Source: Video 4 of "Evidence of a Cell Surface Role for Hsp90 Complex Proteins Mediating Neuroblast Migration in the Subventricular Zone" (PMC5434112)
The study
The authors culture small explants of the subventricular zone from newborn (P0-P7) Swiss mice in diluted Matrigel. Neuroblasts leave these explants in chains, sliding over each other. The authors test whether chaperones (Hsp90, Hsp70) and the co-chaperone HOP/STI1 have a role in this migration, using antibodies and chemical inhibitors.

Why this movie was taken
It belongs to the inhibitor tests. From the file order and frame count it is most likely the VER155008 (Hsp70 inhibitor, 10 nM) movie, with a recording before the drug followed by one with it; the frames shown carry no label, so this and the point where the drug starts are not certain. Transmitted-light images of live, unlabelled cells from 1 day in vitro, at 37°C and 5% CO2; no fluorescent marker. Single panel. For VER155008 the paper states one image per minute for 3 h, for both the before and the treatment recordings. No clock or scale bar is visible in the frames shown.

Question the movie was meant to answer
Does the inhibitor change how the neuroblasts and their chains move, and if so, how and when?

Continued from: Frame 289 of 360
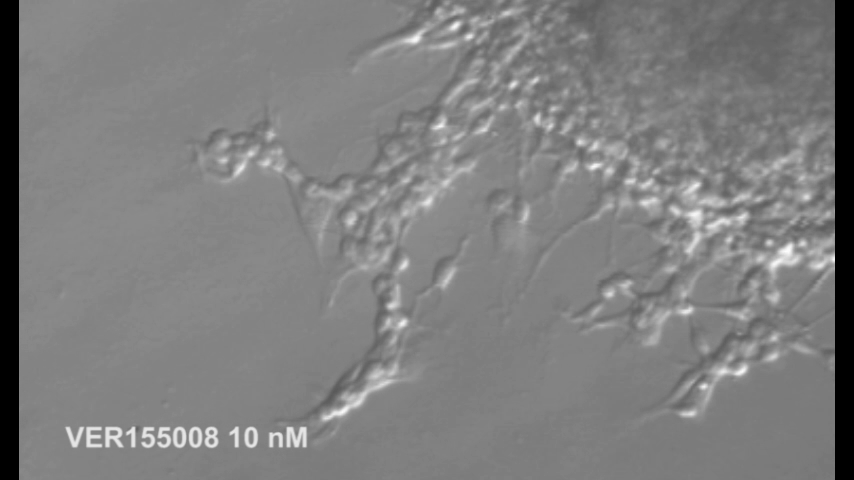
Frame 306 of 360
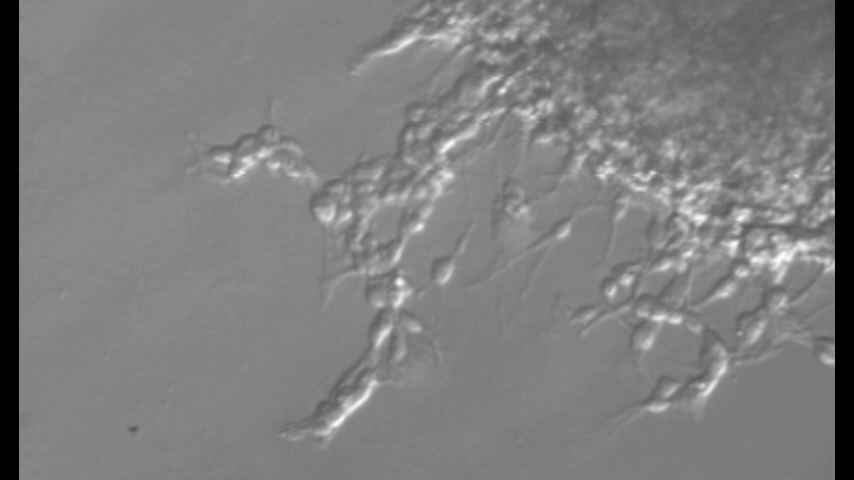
Neuroblasts regain outward progress in places 125 minutes into VER155008, which argues against a progressive arrest. In the bay, a soma leaves the explant margin and slides along a process already in place, mostly over the last 9 minutes, becoming a bipolar cell midway along it. Nuclear translocation therefore still works.

The lower cord's front cells move out by one to two cell bodies behind a long process, while the cord behind them thins to threads. They now join the neighbouring file through a curved arm of cells, so the front keeps neighbour contact by switching partners. The descending tip gains less than half a cell body, as somata bunch at its base and one cell there begins to reach sideways out of the chain.

The sideways cluster unpacks into a bent file reaching back toward the branch point, its front stationary. There, a flattened fan gives way to a round soma within about 6 minutes, probably through process retraction.

The tethered pair remains two distinct, rounded somata, while a separate cell in the bay looks grainy and blurred, through focus or possibly deterioration. Any Hsp70-dependent effect remains uneven.

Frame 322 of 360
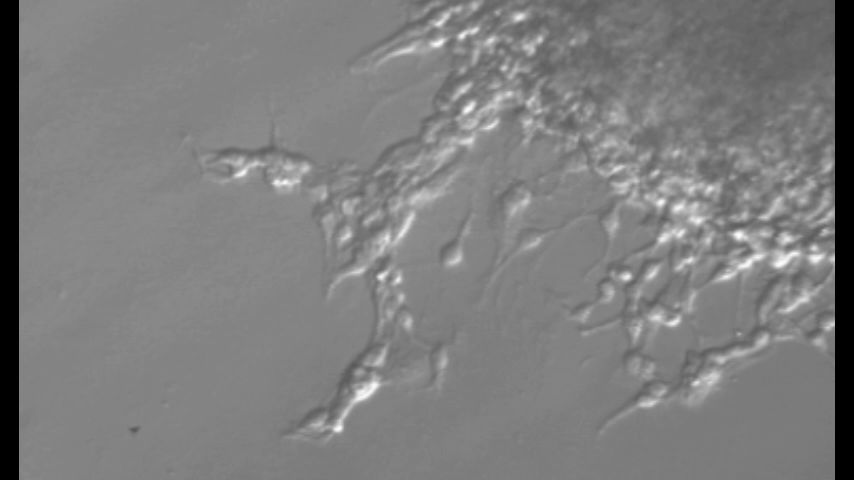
Neuroblasts still translocate and re-form chain links 141 minutes into VER155008, so the traffic continues without arrest. The bipolar bay cell slides outward by about one to two cell bodies while its curved process still reaches the explant margin, and a tapered soma follows it from that margin behind a longer process.

The lower cord changes partners again. Its curved arm to the neighbouring file opens within about 8 minutes, as somata fill the cord's threadlike rear and restore a continuous file toward the explant. Meanwhile a soma leaves the neighbouring file and comes close to the cord's front, whose leading process lengthens slightly.

The sideways cluster straightens and regains a narrow link to the branch point, where the bulky round soma gives way to elongated cells. Somata leave the descending branch's base and bunch farther along, and one cell moves out of the branch's side to become a spindle within about 8 minutes, but both chain tips barely advance.

The grainy bay body sharpens into a smooth, drop-shaped soma with an outward process, so focus explains its look better than deterioration. Stalled fronts with active traffic still resemble baseline.

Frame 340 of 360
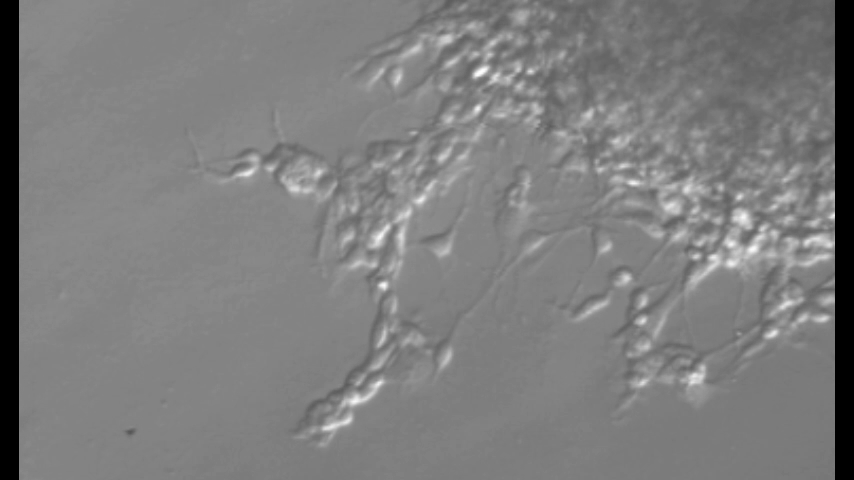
Neuroblasts keep sending out processes and sliding 159 minutes into VER155008, but cells gather within chains more than they advance the fronts. The bipolar bay cell extends its outer process within minutes until it appears to touch the spindle cell that left the side of the descending branch; its soma barely follows, so reaching a neighbour does not guarantee nuclear translocation. The lone cell just below the branch point grows a new side process toward the chain and becomes triangular, probably reorienting.

The lower cord changes partners again. Its front cells bunch and shorten their leading process, and over about 6-9 minutes they join the neighbouring file as their link to the cord's rear thins, consistent with unequal pulling by the two groups. Nearby, the outer cell of the tethered pair appears to slide into the process ahead of it, becoming one thin, elongated body apart from its rounded partner.

Sideways-chain somata collect into a round cluster against the branch point, leaving a slender front cell and persistent side processes. Descending-branch somata bead toward a nearly stationary tip.

Protrusion and sliding thus survive late exposure; clustering also occurred at baseline, so an Hsp70-dependent effect remains unproven.

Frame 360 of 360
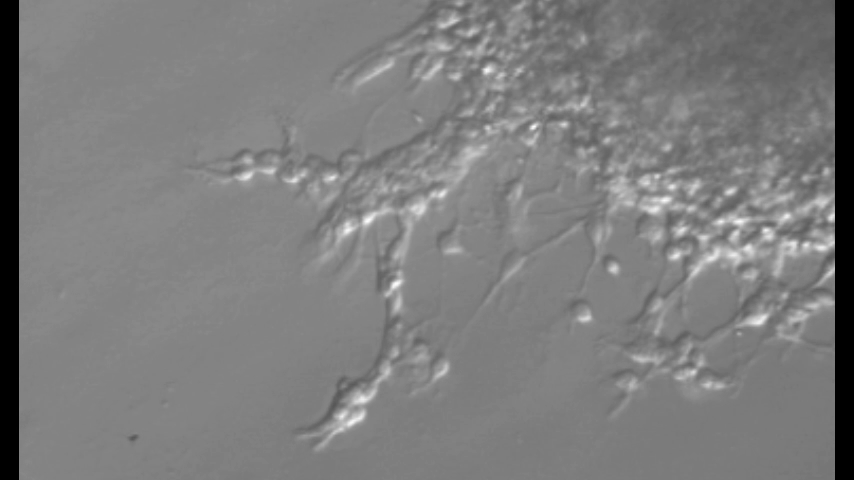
Neuroblasts still migrate 179 minutes into VER155008, so neither sliding nor protrusion has stopped by the end. The sideways chain's round cluster unpacks into a beaded file reaching the branch point, mostly in the last 10 minutes. Its tip is stationary, showing that the clustering was reversible. Descending-branch somata gather behind short front processes, leaving a thinner strand to the rear; the tip ends close to where it stood when treatment began, after gaining about four cell bodies before the drug.

The bipolar bay soma now slides outward by one to two cell bodies along its process, although contact with the spindle cell is no longer clear. Nuclear translocation was therefore delayed rather than absent. The short upper cord's front cell elongates and advances about one cell body.

By contrast, the elongated member of the tethered pair rounds up within about seven minutes. Both cells end separate and compact, with no clear tethers of their own, though a neighbouring bay cell's process ends beside one of them; detachment or early death is possible.

Over three hours, traffic, stalls and reversals resemble baseline. The movie shows no abrupt arrest, but a modest Hsp70-dependent slowing would require tracking cells and comparing with untreated cultures.

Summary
Neuroblasts leave the subventricular zone explant by using one another's somata and processes as tracks. A cell usually extends a process first, and its soma follows minutes later, stalls or slides back.

During baseline (frames 1–180, about 3 h), somata streamed through chains whose fronts mostly held position. The descending branch was the main exception, advancing in steps at about 62, 86 and 146 min and gaining about four cell bodies in all. Chains also stretched, broke and re-formed: the sideways chain nearly lost its followers at 146 min and regained a link by 170 min.

In VER155008 (from frame 181), some front cells lost reach by 24 min, and several groups clustered by 57 min. The descending tip drew back by 72 min. These changes were not lasting: the lower cord moved out at 89 and again at 125 min, and a bay soma slid outward at 125 and 179 min. The sideways chain's late cluster unpacked into a file again. Sliding, protrusion and adhesion therefore persisted to the end.

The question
Partly. The movie shows no abrupt arrest, lasting loss of protrusion or general chain breakdown under 10 nM VER155008. Retraction, rounding and stalling occur in frames 205–253, but frames 222, 270, 306 and 360 show recovery, and baseline frames 87, 110 and 147 already contain stalls, reversals or rupture. In brain slices too, many untreated neuroblasts move in local, exploratory patterns (PMC2780296). From minute to minute the chains change shape about as fast with the drug as before it, apart from a slightly slower first 20 minutes in both recordings. The same comparison shows a clear, reversible slowing in the study's anti-STI1 movie, and in its geldanamycin movie chains merge into a broad mass at the explant; neither happens here.

A subtler effect remains possible: the descending branch gained four cell bodies before the drug but made no net progress during it. The pause and field shift at frame 181 (about ten minutes of ordinary movement, or less), a single explant, no untreated recording of equal age and no cell tracking prevent attribution. Since 10 nM is hundreds of times below the inhibition constants measured for purified Hsp70 (2.9–10.9 µM, PMC3827032), target engagement is also uncertain.

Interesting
First, process extension and soma movement separate in time. The bay cell's process reached out by frame 340, but its soma moved later, by frame 360; in frame 238 somata slid back while processes remained. Nuclear pulling may need its own trigger. I am confident of the delay, not the cause. Labelling nuclei, centrosomes and actomyosin, with myosin II inhibition, would test this.

Second, cells exchange neighbours. The lower cord joined, left and rejoined the adjoining file (frames 306–340), and the tethered pair formed when a soma slid across from the explant margin (frames 126–156), suggesting that adhesion and tension route traffic. I am fairly sure of the exchanges, less so of tension. Laser-cutting links and perturbing N-cadherin or PSA-NCAM would test it.

Third, soma traffic is largely uncoupled from front advance: the sideways chain was repeatedly refilled, yet its tip made no clear net progress over either recording, and the descending branch kept filling under the drug while its front stood still. Tip cells, or the Matrigel ahead, may limit advance. I am confident of the pattern, not the limit. Sparse labelling, tip-cell ablation and varied Matrigel density could distinguish these.

